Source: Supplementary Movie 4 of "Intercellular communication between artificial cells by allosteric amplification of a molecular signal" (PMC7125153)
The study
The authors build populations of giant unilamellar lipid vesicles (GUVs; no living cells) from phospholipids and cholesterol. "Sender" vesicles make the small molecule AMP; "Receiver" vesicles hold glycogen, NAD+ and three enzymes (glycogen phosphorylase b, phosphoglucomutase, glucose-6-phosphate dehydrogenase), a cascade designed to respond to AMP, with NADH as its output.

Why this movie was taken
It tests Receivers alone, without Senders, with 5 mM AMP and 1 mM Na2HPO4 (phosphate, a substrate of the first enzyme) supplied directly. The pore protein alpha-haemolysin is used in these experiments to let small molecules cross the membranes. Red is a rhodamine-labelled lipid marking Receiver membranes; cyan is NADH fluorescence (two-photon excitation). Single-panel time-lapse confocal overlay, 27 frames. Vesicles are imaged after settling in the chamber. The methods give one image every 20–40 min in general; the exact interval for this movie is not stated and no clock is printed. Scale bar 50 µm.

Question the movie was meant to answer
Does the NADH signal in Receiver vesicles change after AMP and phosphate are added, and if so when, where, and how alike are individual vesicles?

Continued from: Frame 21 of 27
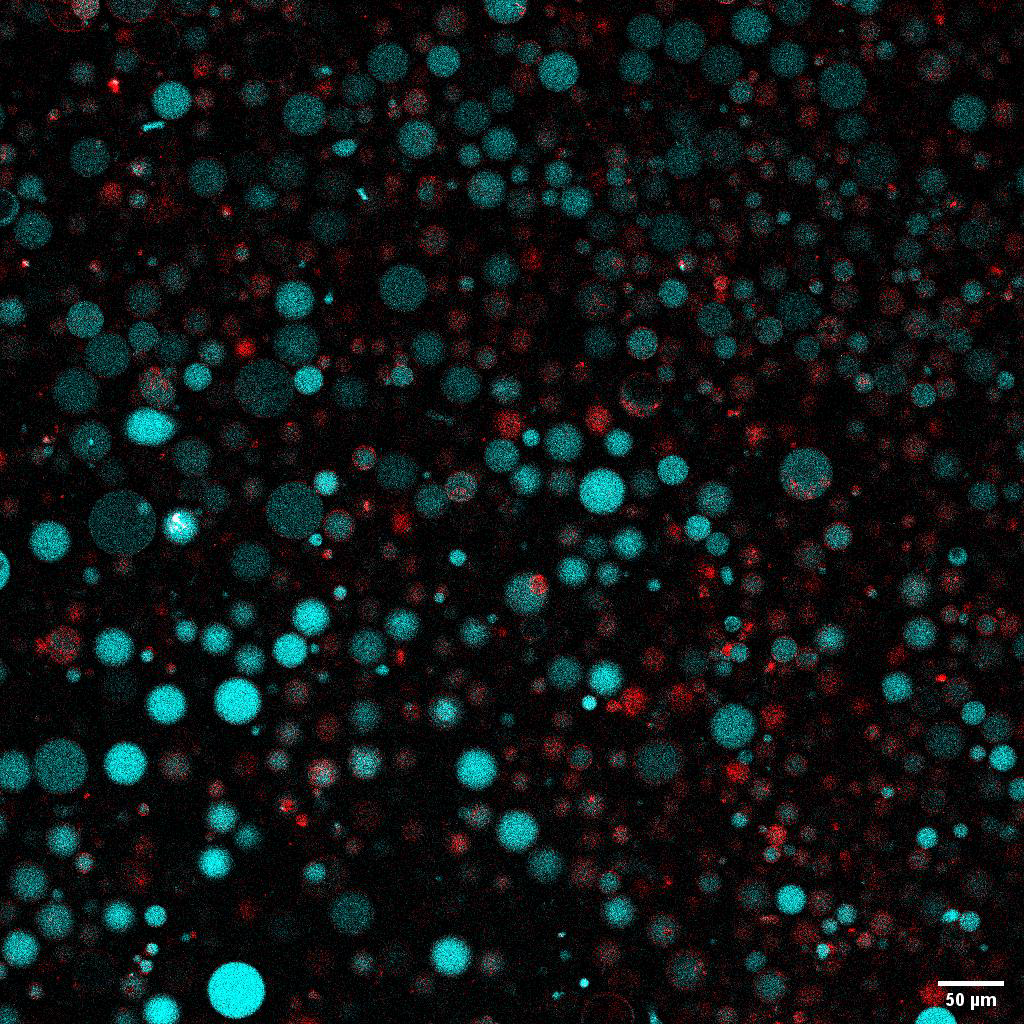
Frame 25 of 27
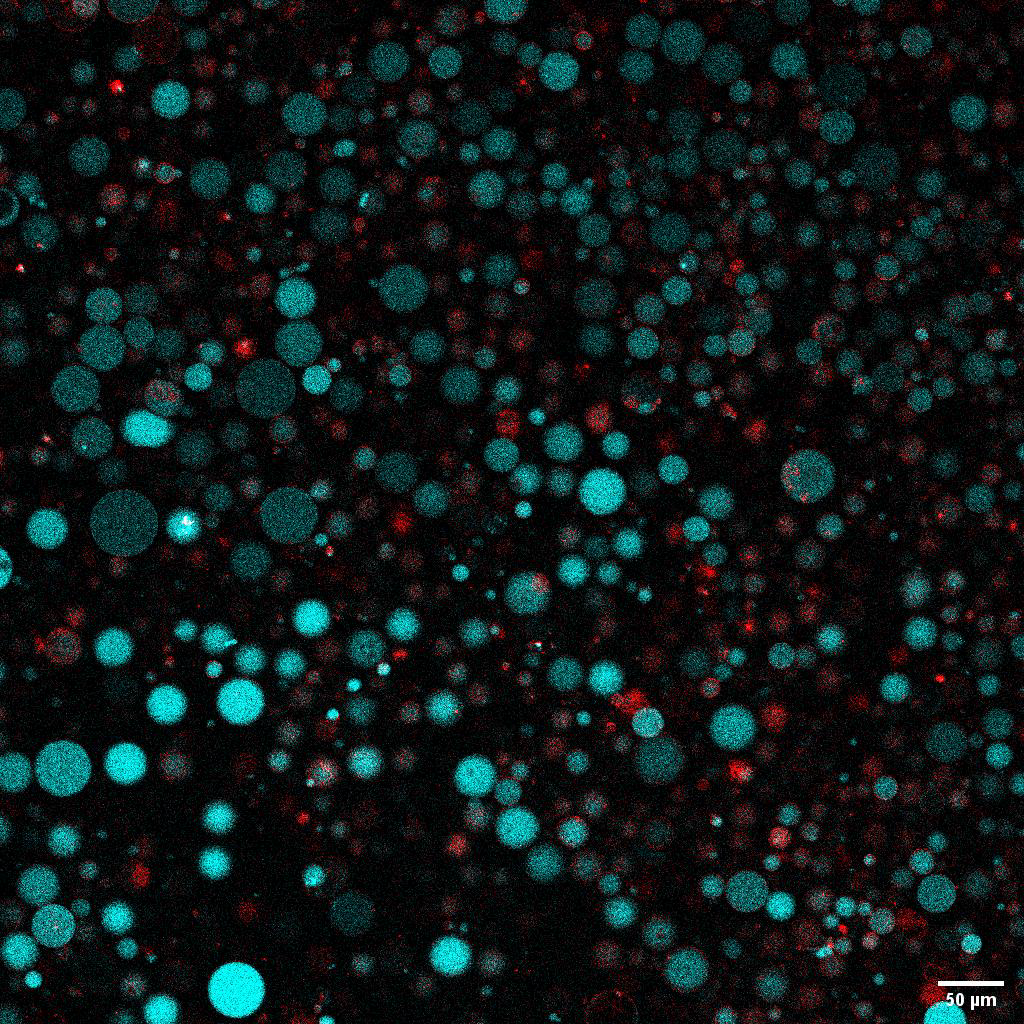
The Receivers are settling into different outputs, while a minority of slow vesicles keep accumulating NADH. The large lumen near the lower left edge is speeding up: inside an unbroken rim it gained little at first, then most of its rise of about two-thirds came in the last two frames. A cluster of medium vesicles on the upper left also rises by roughly a third to a half. Their cascades must still be making NADH faster than it leaks, so enzyme activity and substrates are not exhausted there. The biggest left-hand vesicle gains steadily but slowly, so it stays dim, and size alone still does not explain output.

Many bright lower-left lumens hold steady. Production may balance leakage, or the reaction may have stopped with NADH well retained; the brightest one is near the display limit, which could hide further gain. The upper-right vesicle has lost about half its signal and the early lower-left leader about a third, so loss still wins in some.

One bright lumen in a lower-left pair was replaced between single frames by a weaker one slightly displaced from it. Movement is at least as plausible as sudden leakage, since its partner kept its signal.

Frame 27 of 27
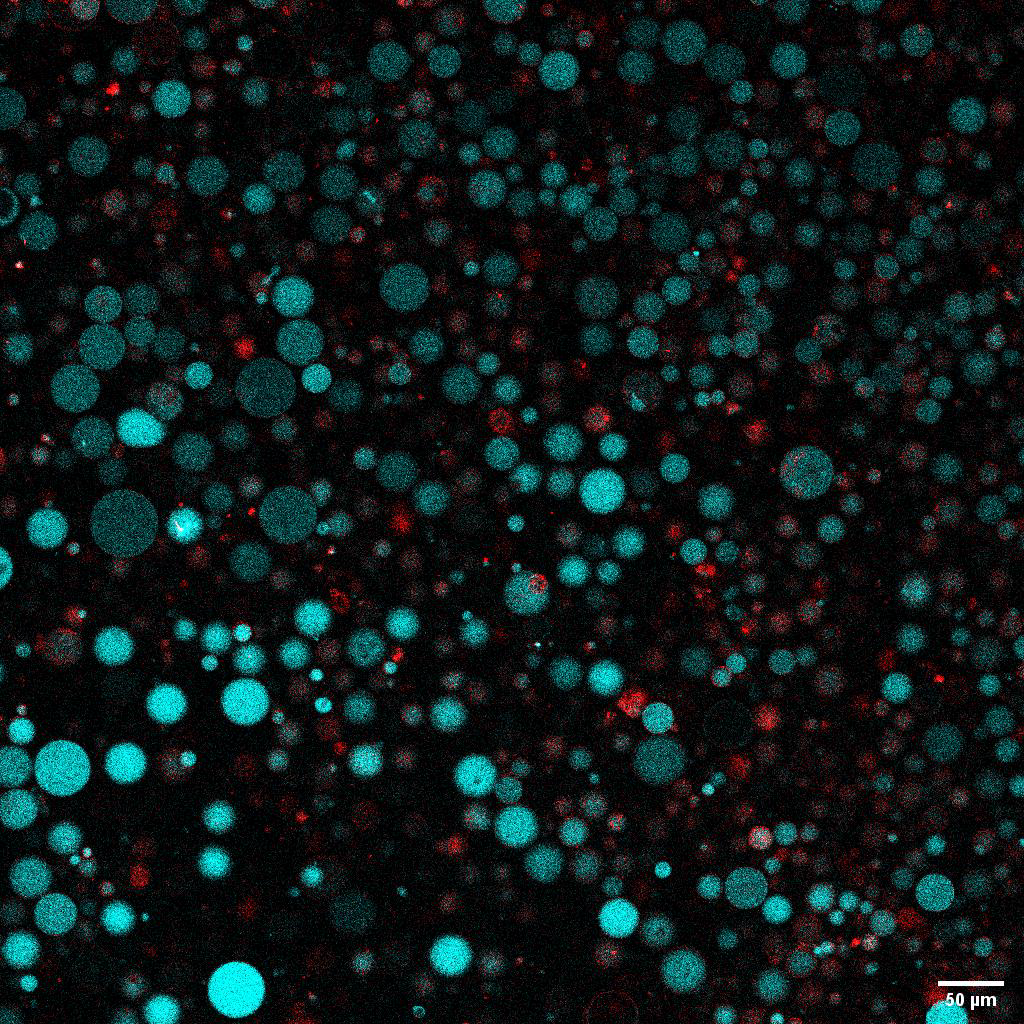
Most Receivers have reached slowly changing, unequal NADH levels, but two large ones show that the store can be lost abruptly. Near the upper left, a large vesicle that had been gaining slowly falls to about a quarter of its signal at frame 26 and lower still at frame 27, leaving a dim disc in the same place. In the lower right-centre, another brightens as its edge sharpens, then loses about nine-tenths of its NADH in the last step, while a faint outline of about the same size remains. Most neighbours keep their signal, so a general focus change or bleaching is unlikely. Each membrane probably opened briefly and resealed, as stretched giant vesicles are known to do (PMC4197780), letting NADH escape and dilute; replacement by an empty vesicle is less likely. Some smaller bright bodies simply vanish, and for these bursting and drift remain inseparable.

Production continues elsewhere: the large lumen near the lower left edge gains about another third, still at its fastest rate, and a bottom-centre one brightens markedly, although its larger profile suggests refocusing helps.

Over the movie, Receivers given AMP and phosphate did accumulate NADH without Senders, inside their own lumens, but with widely different delays, rates and retention. Without a no-AMP comparison here, the movie alone cannot prove AMP dependence.

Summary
Receivers are lipid vesicles in which AMP should activate glycogen phosphorylase b. Phosphate then splits glycogen, and the next two enzymes pass the sugar on until NAD+ is reduced to NADH. AMP and phosphate probably enter through α-haemolysin pores, so each vesicle's signal reflects production minus loss.

At frame 1 the lumens held no clear NADH. One showed a faint haze at frame 2, and a minority, about 20 in the field, had filled by frame 3. Recruitment spread to roughly 190 lumens by frame 9, 320 by frame 13 and 570 by frame 27, often as a long delay followed by a steep rise. From about frame 6 some early responders faded while others were still starting. By frames 21–27 most in-focus Receivers carried NADH; many held steady, some large ones still gained, and two lost nearly all of it abruptly at frames 26 and 27.

No clock is printed. If the general 20–40 min spacing applies, the first clear signal came after roughly 40–80 min and the movie spans about 9–17 h.

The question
NADH rises in Receivers without Senders, and the movie shows this clearly. The first clear signal is at frame 3, it is widespread by frame 13, and most in-focus lumens have it by frame 27. It appears inside lumens, with no visible build-up between vesicles. Individuals differ widely in delay, rate, level and retention: the early lower-left leader is down to about a fifth of its peak by frame 27, whereas a large vesicle near the lower left edge is dim at frame 13 and bright at frame 27. Even two touching compartments of one divided vesicle differ: the one that filled first fades from frame 10 while its late partner overtakes it and keeps gaining.

Causation is answered only partly. The movie has no version lacking AMP, phosphate or pores, and drift, focus changes and display saturation limit tracking and comparison of single vesicles. In the study's Supplementary Movie 3, Receivers described as unsusceptible stay largely dark while receptive ones fill with NADH, so lasting darkness is possible, but that test uses Senders rather than added AMP.

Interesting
First, some Receivers gain NADH and then fade gradually inside a persisting outline, including the early leader and a large upper-left vesicle. Leakage probably overtakes a slowing cascade. I am fairly sure the loss is real, because neighbours brighten in the same scans, but unsure of its cause. Varying pore dose and co-loading an inert, pore-permeant dye would separate leakage from substrate exhaustion.

Second, losses can be sudden. A large vesicle near the upper left and one in the lower right-centre each empty almost completely, at frames 26 and 27, leaving faint discs or outlines in place. The large upper-right vesicle instead drops by a third in one step at frame 15, holds, then fades. Transient opening and resealing is plausible, with moderate confidence; in other giant vesicles swelling opens pores that reseal within about a second (PMC4197780). Faster imaging with a co-encapsulated large dextran would test it, since α-haemolysin pores retain dextran of about 70 kDa (PMC7736871).

Third, about half of the brightest Receivers lie in the lower-left quarter, where vesicles are sparser, while large lumens elsewhere often stay modest. Local AMP, phosphate or pore supply per vesicle, unequal loading, or uneven focus or illumination could explain this; confidence is low. Tracking vesicles in 3D with a loading dye, and repeating in a rotated chamber, would help.

